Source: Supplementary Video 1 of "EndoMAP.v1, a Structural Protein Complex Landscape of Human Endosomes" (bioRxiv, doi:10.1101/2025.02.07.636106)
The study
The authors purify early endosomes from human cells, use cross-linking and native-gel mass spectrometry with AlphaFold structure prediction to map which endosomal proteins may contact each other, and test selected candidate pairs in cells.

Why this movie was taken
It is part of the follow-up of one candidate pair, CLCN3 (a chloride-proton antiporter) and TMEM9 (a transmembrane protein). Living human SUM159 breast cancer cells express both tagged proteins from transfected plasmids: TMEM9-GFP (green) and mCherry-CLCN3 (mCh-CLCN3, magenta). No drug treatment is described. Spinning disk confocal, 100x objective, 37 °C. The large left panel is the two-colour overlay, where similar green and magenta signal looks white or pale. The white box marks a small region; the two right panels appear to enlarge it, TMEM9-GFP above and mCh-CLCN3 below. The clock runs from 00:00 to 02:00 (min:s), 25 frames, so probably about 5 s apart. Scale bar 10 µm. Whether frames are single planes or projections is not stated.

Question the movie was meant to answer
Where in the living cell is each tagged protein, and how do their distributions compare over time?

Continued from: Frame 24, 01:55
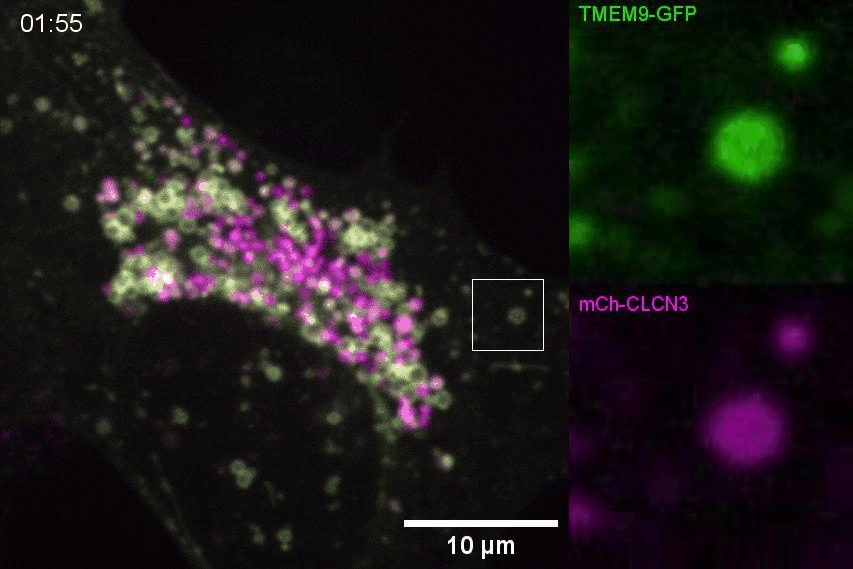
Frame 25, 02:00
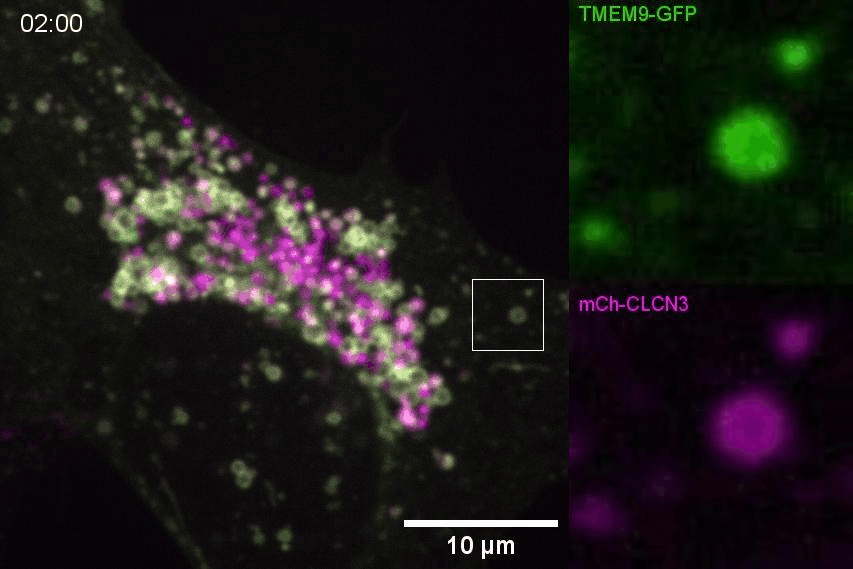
The large peripheral endosome ends the movie almost at rest, shifting less than 0.1 µm with TMEM9-GFP and mCh-CLCN3 still superimposed; its motors are probably disengaged or balanced, or it is tethered. The compact spot left where the two small endosomes came together also stays put with both proteins, now for about 25 s, still compatible with fusion but not proof of it.

On the cluster side, a vesicle that was cut off by the edge of the boxed region moves outward by roughly 0.3 µm, bringing both proteins into view, with TMEM9-GFP clear and mCh-CLCN3 fainter. The perinuclear cluster only jostles, its mCh-CLCN3-dominated vesicles still distinct.

Over two minutes, TMEM9 and CLCN3 thus share many endosomes and stay together through inward runs, reversals and pauses, but their proportions differ between vesicles. This is what a complex would predict, yet two proteins independently resident in one membrane would also co-travel, and overexpression could broaden their overlap.

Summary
SUM159 endosomes carry TMEM9-GFP and mCh-CLCN3 through a system that, in other work, sets luminal pH and chloride: the V-ATPase pumps protons, CLCN3 exchanges chloride for protons, and TMEM9 binds CLCN3 and inhibits that exchange (PMC11962092, PMC12403049). Throughout 00:00-02:00, the cell keeps most labelled vesicles jostling in a cluster beside the probable nucleus, where double-labelled rings mingle with mCh-CLCN3-dominated, filled-looking vesicles without visibly converting. At the cluster's end, one vesicle of each kind parts in opposite directions between 00:35 and 00:45.

One large peripheral endosome rests until 00:25, steps toward the cluster until 00:50 with a pause at 00:35-00:40, retreats nearly 2 µm by 01:25, then drifts slightly back and nearly stops. Both proteins stay with it. Its stop-and-go motion probably reflects alternating dynein and kinesin pulls, though no motor or microtubule is labelled and tethering or local drift may contribute. Beside it, two small double-labelled endosomes approach briefly at 01:00 and again from 01:15, touch or nearly touch by 01:25, and become one spot at 01:35-01:40. The spot holds roughly their combined signal, which fits fusion or tight docking better than one leaving focus.

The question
The movie answers this partly. It shows clearly that TMEM9 and CLCN3 share many perinuclear and peripheral vesicles, and that the large endosome keeps both while moving inward (00:30-00:50), outward (00:55-01:25) and resting (02:00). Overlap is incomplete, because mCh-CLCN3-dominated vesicles persist from 00:00 to 02:00. In the cluster, mCh-CLCN3 signal falls by about 15% while TMEM9-GFP holds, so double-labelled rings shift toward TMEM9-GFP, probably because mCherry bleaches faster; late ratios should not be read as CLCN3 loss. Expression is from plasmids, no compartment marker is present, and one endosome supplies most of the tracking. Co-travel fits a complex but cannot show binding, function or the endogenous distribution.

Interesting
The mCh-CLCN3-dominated vesicles look filled, whereas double-labelled ones look ringed. They may be true TMEM9-poor compartments, or lysosomes retaining mCherry while GFP is quenched or degraded; if both tags face the cytosol, as the proteins' topology suggests, the second idea needs membrane internalised into the lumen. I am sure their proportions differ, but less sure about filling, since the brightest are near display saturation. LAMP1 and pH markers, swapped tags and antibodies to untagged CLCN3 would test this.

A thin, tubule-like structure carrying both proteins stays below the boxed region, about 4 µm long. An mCh-CLCN3-rich vesicle lies over it at 00:15-00:20, leaves, returns by 01:00, sits at its tip until about 01:35 and leaves again. A shared track or transient contact could explain this. The visits are fairly clear, contact is a guess; a tubule marker such as a sorting nexin, with microtubules labelled, would help.

Several double-labelled vesicles overlying the probable nucleus stay within about 0.5 µm for two minutes while clustered neighbours reshuffle. They could be tethered, or squeezed between nucleus and plasma membrane. Their stillness is clear; the cause is a guess. Three-dimensional imaging with microtubule and nuclear labels, plus nocodazole, would help.

The two small endosomes seen as one spot after 01:35 may have fused. My confidence is moderate, since tight docking could add their signals too. Faster volumetric imaging with separately labelled cargo in each vesicle could show content mixing, and SNARE disruption could test the mechanism.

